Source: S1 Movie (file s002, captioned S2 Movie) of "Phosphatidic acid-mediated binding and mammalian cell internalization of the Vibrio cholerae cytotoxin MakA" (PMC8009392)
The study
The authors add MakA, a protein toxin secreted by the bacterium Vibrio cholerae, to cultured human cells and test how it interacts with them and what it does inside.

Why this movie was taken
It is part of a set of tests of possible endocytic routes, using markers for each. Live CaCO2 cells (human colon tumour line) carry GFP-Cav1 (green, the caveolin-1 protein). Left panel: vehicle (20 mM Tris). Right panel: MakA labelled with Alexa568 (red, 250 nM). Nuclei are blue (Hoechst 33342). Not every cell shows green. Confocal imaging was done 24 h after treatment; the printed clock runs from 0 to about 10 min 14 s. Scale bars 10 µm. A white arrowhead is drawn in the right panel.

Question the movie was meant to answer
Where are GFP-Cav1 and MakA in the cells, and how does GFP-Cav1 move with and without MakA?

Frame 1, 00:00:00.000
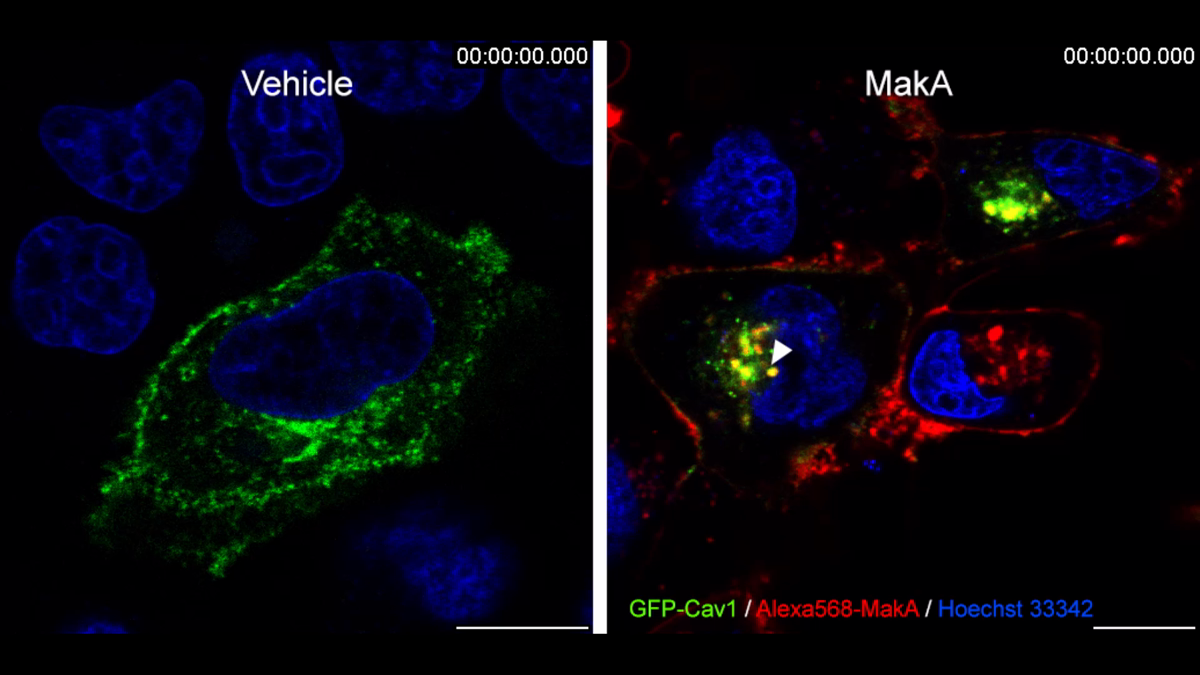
Caveolin-1 normally inserts into the cytoplasmic face of membranes, leaves the Golgi as oligomers, and with cavins shapes cholesterol-rich pits, the caveolae, at the cell surface. Most caveolae stay put and a few bud inward. The experiment asks whether MakA enters and travels with this protein, and whether toxin exposure alters its distribution and motion.

In the vehicle cell, GFP-Cav1 occupies its expected places: a punctate rim along the plasma membrane, scattered cytoplasmic spots, and a dense patch against the nucleus, probably Golgi. The label is Cav1 rather than Lamp1: the companion GFP-Lamp1 movie shows scattered internal vesicles and no such rim.

After 24 h of toxin, MakA coats the cell edges, clumps between neighbours and fills internal compartments. Both GFP-Cav1 cells here hold about nine-tenths of their GFP signal in a juxtanuclear cluster, with little at the surface; an equal-sized area of the vehicle cell never holds more than about a third. Roughly half of the cluster's caveolin lies where MakA is strong (arrowhead). These bodies are probably endolysosomes, because the juxtanuclear MakA bodies of the companion movie carry Lamp1, but the overlap could reflect joint uptake or separate routes converging. Overexpressed caveolin may also reach late endosomes by itself. A neighbour without visible GFP-Cav1 contains MakA beside its indented nucleus, so the tagged protein is not needed for uptake, though endogenous caveolin is not ruled out. Motion cannot be judged yet.

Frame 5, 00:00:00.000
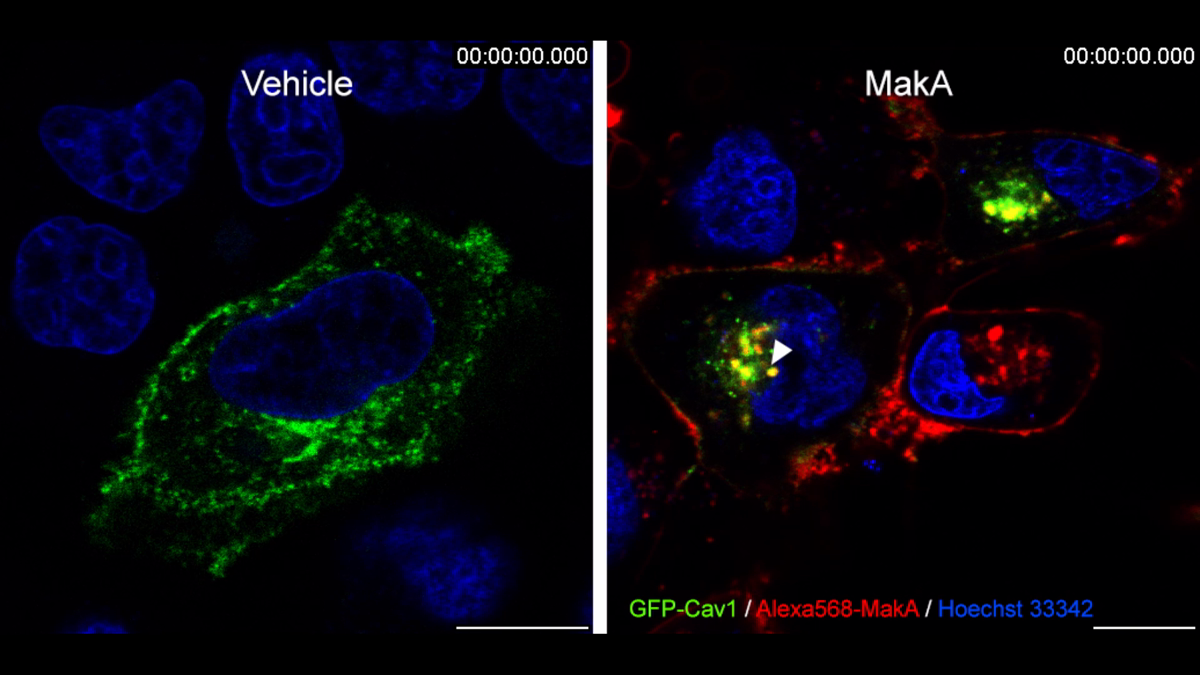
No biological time has passed: the clock still reads zero and both sets of cells are unchanged, so this is the same instant held on screen. The unchanged GFP-Cav1 rim in the vehicle cell and the unchanged Cav1–MakA cluster beside the nucleus in the treated cell therefore say nothing yet about whether caveolin is stable or mobile.

One detail of the starting state is useful for later. Between the surface and the nucleus, the vehicle cell has a small ring of GFP-Cav1 about 1 µm across. A single caveola is only 60–80 nm wide, so this is probably caveolin on the outer membrane of an endosome, or caveolae clustered around a surface infolding. Some caveolin may thus reach internal membranes without toxin, and what sets the MakA-treated cells apart is how much of it has gathered there.

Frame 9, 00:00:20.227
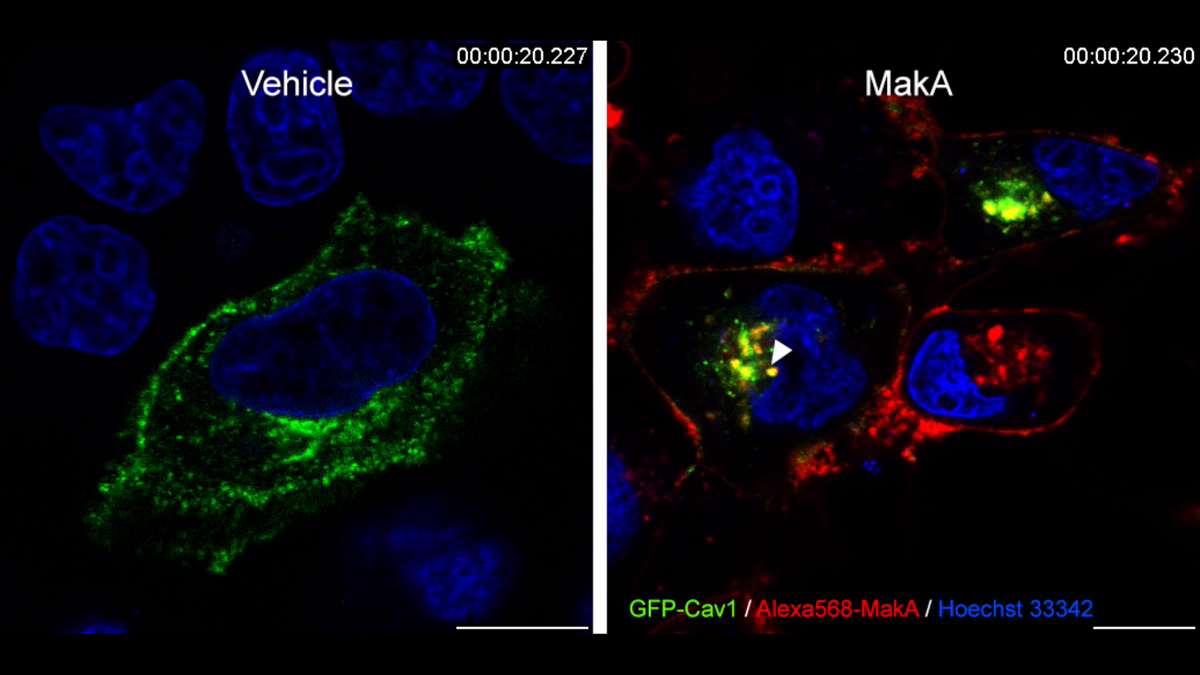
In the vehicle cell, caveolin-1 splits into a stable pool and a moving one. After 20 s the GFP-Cav1 rim along the plasma membrane and the dense patch with its curved strand beside the nucleus keep their overall form, while many small cytoplasmic spots between them have rearranged. These are probably vesicles and endosomes jostling or being carried by motors, but at 20 s per step individual spots cannot be matched, so speed and direction stay unknown.

The micrometre-wide Cav1 ring is gone, with a pair of spots now about 2 µm away. It may have moved, changed shape or left the optical section, which slightly favours a mobile endosome over a fixed surface infolding.

In the MakA-treated cells, the juxtanuclear clusters stay in place, and the arrowhead compartment still carries both Cav1 and MakA. Some fine spots shift, but the large compartments barely move. This hints at less mobile caveolin, though one interval cannot establish it.

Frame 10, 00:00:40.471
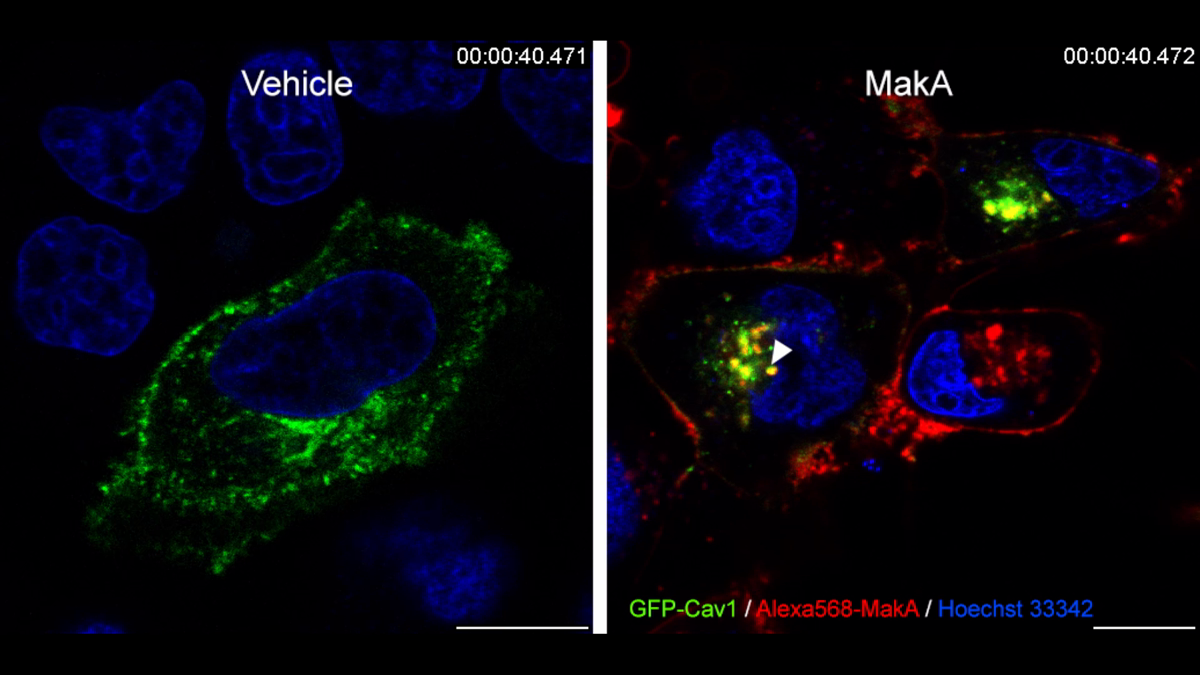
Caveolin in the vehicle cell keeps its territories while the membranes carrying it continue to rearrange. The juxtanuclear patch holds its place, and its curved strand, about 3 µm long, is slightly thicker. The link between strand and patch, dimmer at 20 s, is again about as strong as at the start, so that pool is anchored yet internally changing. A finer streak, about 1.5 µm long, has also become distinct beside the patch. These are probably Golgi or recycling-endosome membranes extending and reconnecting, although a slight focus shift could also reveal such links. Peripheral spots have again changed pattern along a largely preserved surface rim, which supports the split into stable and moving pools.

In the MakA-treated cells, the large Cav1–MakA compartments hold position for a second interval, the arrowhead one included, with only small changes in fine spots. MakA bodies in the neighbour without visible GFP-Cav1 shift by less than half a micrometre and keep their arrangement, so tagged caveolin is probably not what confines them. The reduced-mobility reading needs caution: these large clusters are being compared with small peripheral spots, and the vehicle's own juxtanuclear patch also stays put.

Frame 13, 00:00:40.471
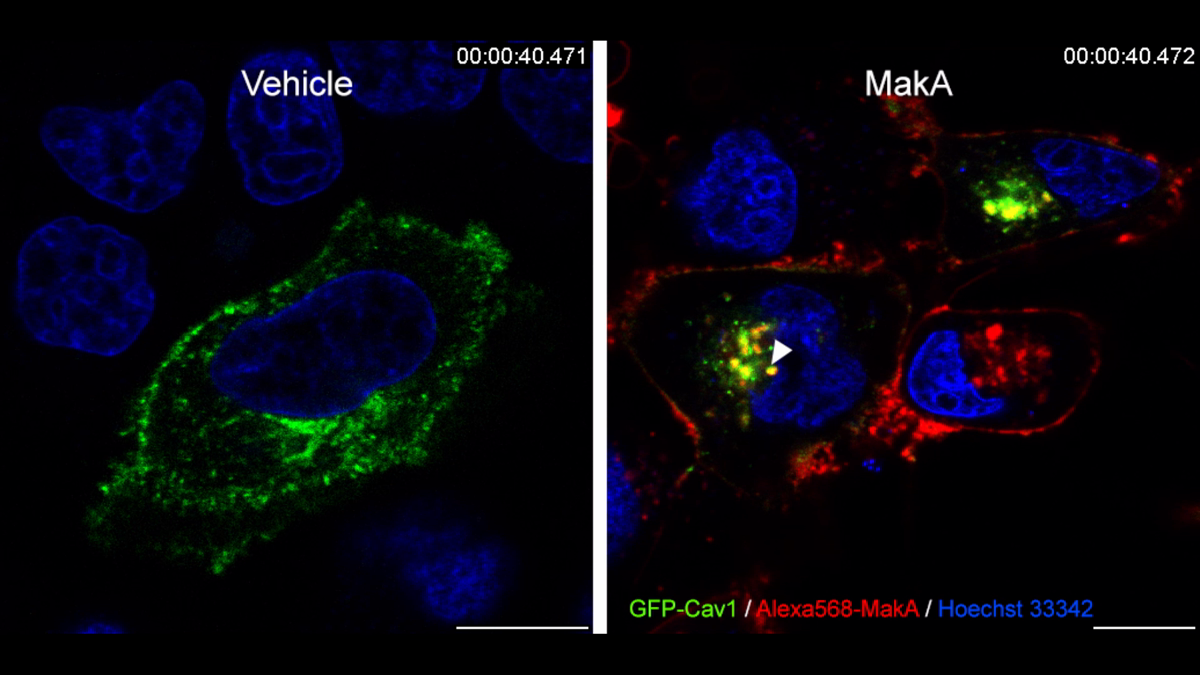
No biological time has passed: the clock still reads 40.471 s, and both the vehicle cell's GFP-Cav1 rim and the MakA-treated cells' Cav1–MakA clusters are unchanged. This repeat therefore adds nothing to the case for stable or less mobile caveolin.

The held instant does show where toxin and caveolin meet. In the arrowhead cell, MakA lines the plasma membrane with only faint, patchy GFP-Cav1 beside it, while the strong overlap lies in the compartments next to the nucleus. MakA can therefore sit on the surface without much tagged caveolin, probably bound to the membrane directly. Overlap mainly inside the cell fits the two converging on endolysosomes slightly better than MakA gathering in surface caveolae. However, 24 h after toxin addition, caveolae that carried MakA inward earlier could have left the same picture.

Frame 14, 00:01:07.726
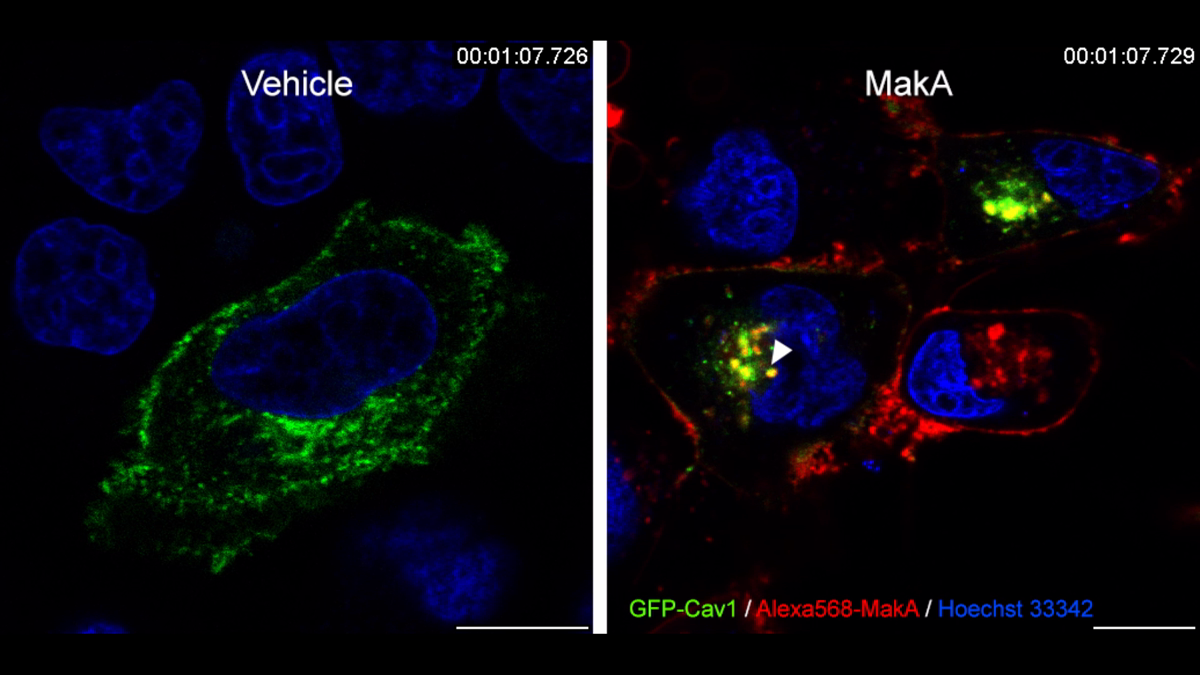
Caveolin-1 in the vehicle cell keeps remodelling inside its juxtanuclear pool as well as at the periphery. Over 27 s the patch stays against the nucleus, but the strand joined to it loses its distinct branching outline and blends into a broader meshwork, while the surrounding spots take up a new pattern. Membrane tubules of the Golgi or recycling endosomes are probably shifting and reconnecting, although a small focus change could contribute. The plasma-membrane rim persists, but a bright spot along it is no longer distinct; its caveolae may have dispersed or left the optical section.

This allows a fairer comparison, between two juxtanuclear pools. In the MakA-treated cells, the Cav1–MakA compartments, including the arrowhead one, keep nearly the same shape and arrangement over this longer interval. That modestly strengthens the case for less mobile caveolin, probably held in large, crowded endolysosomes. Still, very bright compartments can hide exchange within them, and few cells are in view.

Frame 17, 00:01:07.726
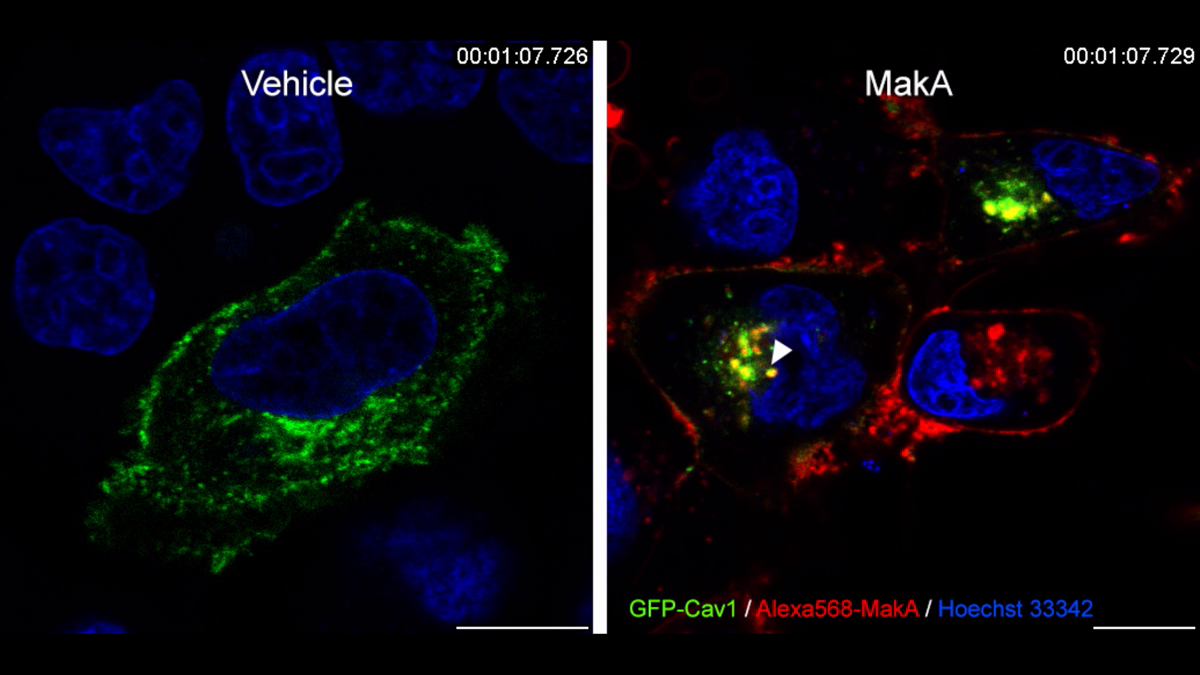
No biological time has passed: the clock still reads 1 min 7.7 s, and neither the vehicle cell's GFP-Cav1 rim and juxtanuclear meshwork nor the treated cells' clusters have changed. This repeat is not evidence of slower caveolin.

The held instant does show that caveolin and MakA share only part of the internal membrane system. In the upper treated cell, strongly mixed compartments sit within a halo of finer spots that carry mainly GFP-Cav1. In the arrowhead cell, mixed bodies lie among others dominated by one protein or the other. A single carrier bringing both inward would be expected to give more uniform mixing at first, though later sorting and fusion over 24 h could blur that. The mosaic therefore fits separate pools merging in some endolysosomes, with the Cav1-only spots probably being Golgi, recycling or earlier endosomal membranes. It does not exclude caveolar uptake.

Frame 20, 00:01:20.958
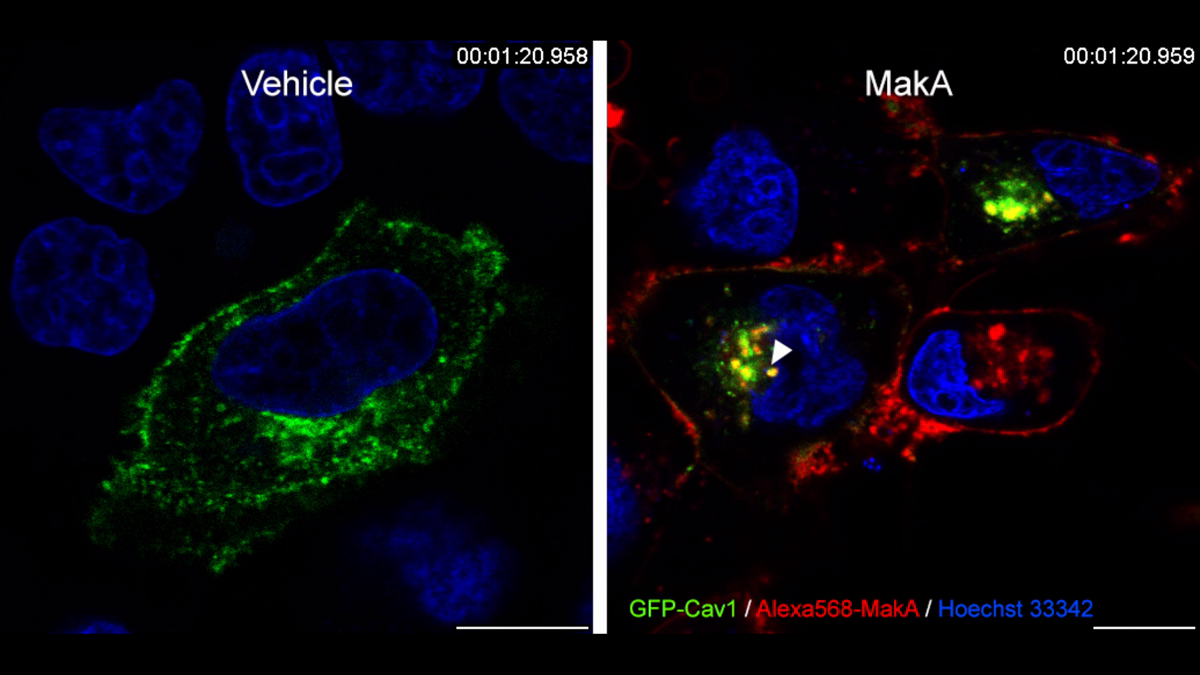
Caveolin-1 in the vehicle cell is redistributed within 13 s, the shortest interval so far, so its mobile pool moves on a timescale of seconds. The bright spot on the lower cell margin is not new: it has held its place there over the previous intervals and now brightens slightly, as expected of anchored caveolae with small focus or signal fluctuation. A rounded body just under 1 µm wide now stands out in the cytoplasm near the nucleus, where a dimmer spot lay before; this could be a carrier arriving, or one entering the optical section. The juxtanuclear patch keeps its seat against the nucleus, while the membranes trailing from it shift from a loose meshwork into a blockier mass. The nucleus keeps its outline, so whole-cell drift cannot explain these changes.

In the MakA-treated cells, the arrowhead compartment stays beside the nucleus carrying both proteins, and both Cav1–MakA clusters keep their general arrangement with only slight local changes. This again fits caveolin held in slow endolysosomes, but 13 s allows little time for large bodies to travel, so it adds only a little support.

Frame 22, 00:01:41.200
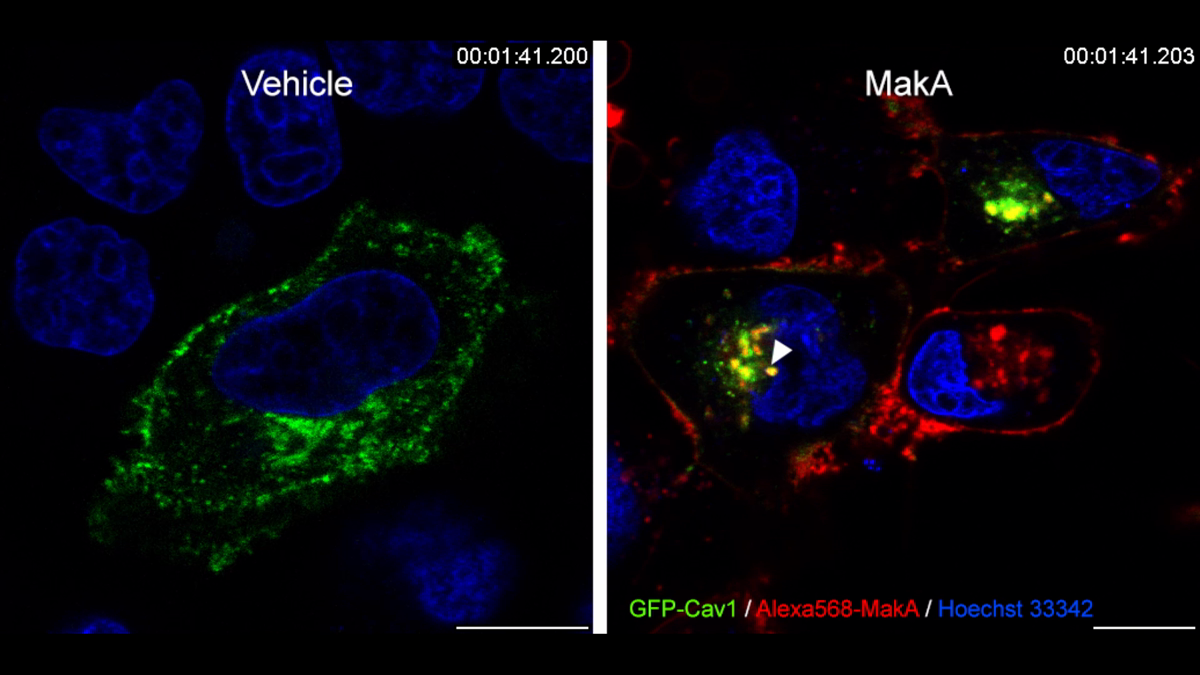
Caveolin-1 in the vehicle cell now shows both behaviours within single spots. The bright one on the lower margin is still there 20 s later, within about half a micrometre of its earlier place, as expected of caveolae held at the plasma membrane. The one between nucleus and surface is gone, so it was probably a passing carrier, although it may have left the optical section.

The juxtanuclear pool has turned from a blocky mass back into a patch with a distinct curved strand around a darker gap, much like its form at 40 s. Such a return suggests membranes, probably Golgi or recycling endosomes, flexing around a fixed anchor rather than steadily reorganising. A small focus oscillation could look similar.

In the MakA-treated cells, both Cav1–MakA clusters change only in fine detail, and the arrowhead compartment stays put with both proteins. The contrast with the vehicle pool holds for another interval, still in only a few cells.

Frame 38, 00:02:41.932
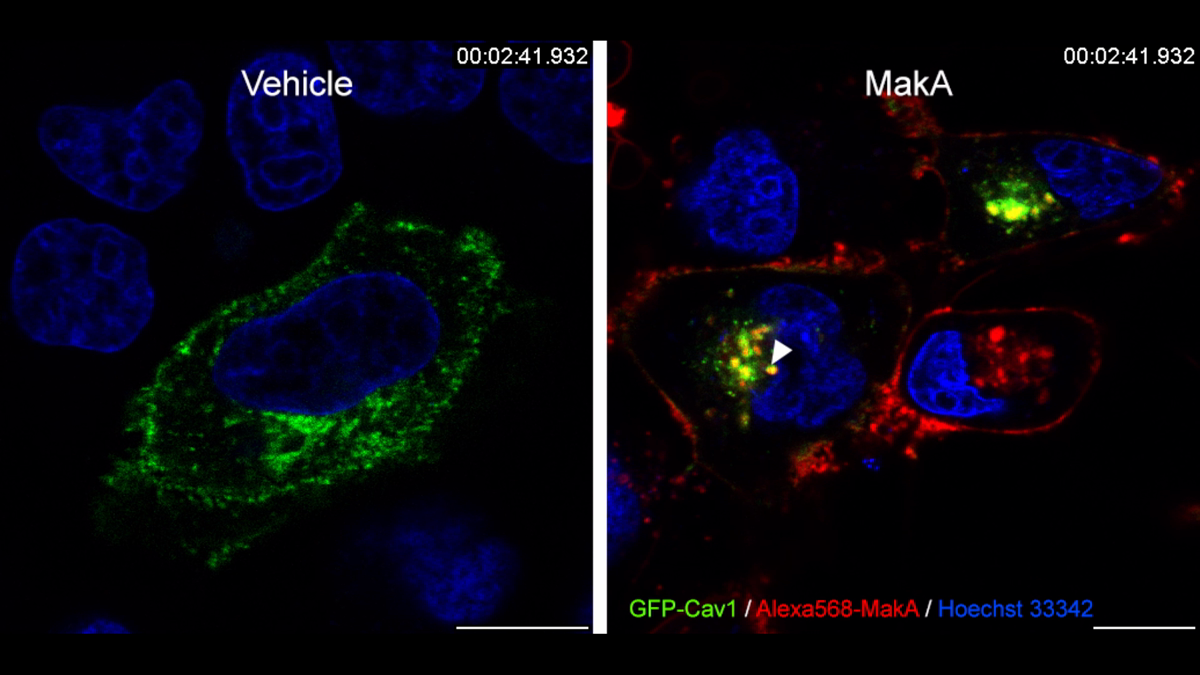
Caveolin-1 in the vehicle cell's juxtanuclear pool keeps one basic layout for a full minute while its membranes are remodelled. The curved strand and patch still frame a dark gap, but their arms shift and the part farthest from the nucleus has become thicker. This supports flexible Golgi or recycling-endosome membranes around a stable anchor. The surrounding spots have changed pattern, as expected if carriers keep moving. The larger loss is at the cell edge: GFP-Cav1 in the thin lower fringe falls by nearly half, and beads along the upper rim weaken by about a quarter, while the juxtanuclear pool keeps its brightness. Bleaching alone would dim all of these, so the thin margin is probably retracting or leaving the optical section, though local loss of caveolin is possible.

In the MakA-treated cells, the main Cav1–MakA bodies have still gone nowhere after three times the previous interval, and the arrowhead compartment remains beside the nucleus with both proteins. This is better evidence of slow transport than the 13 s step was, probably reflecting retention in large endolysosomes. It does not show that MakA causes the slowing: the largest MakA bodies in the neighbour without visible GFP-Cav1 also stay put, so compartment size alone could explain it.

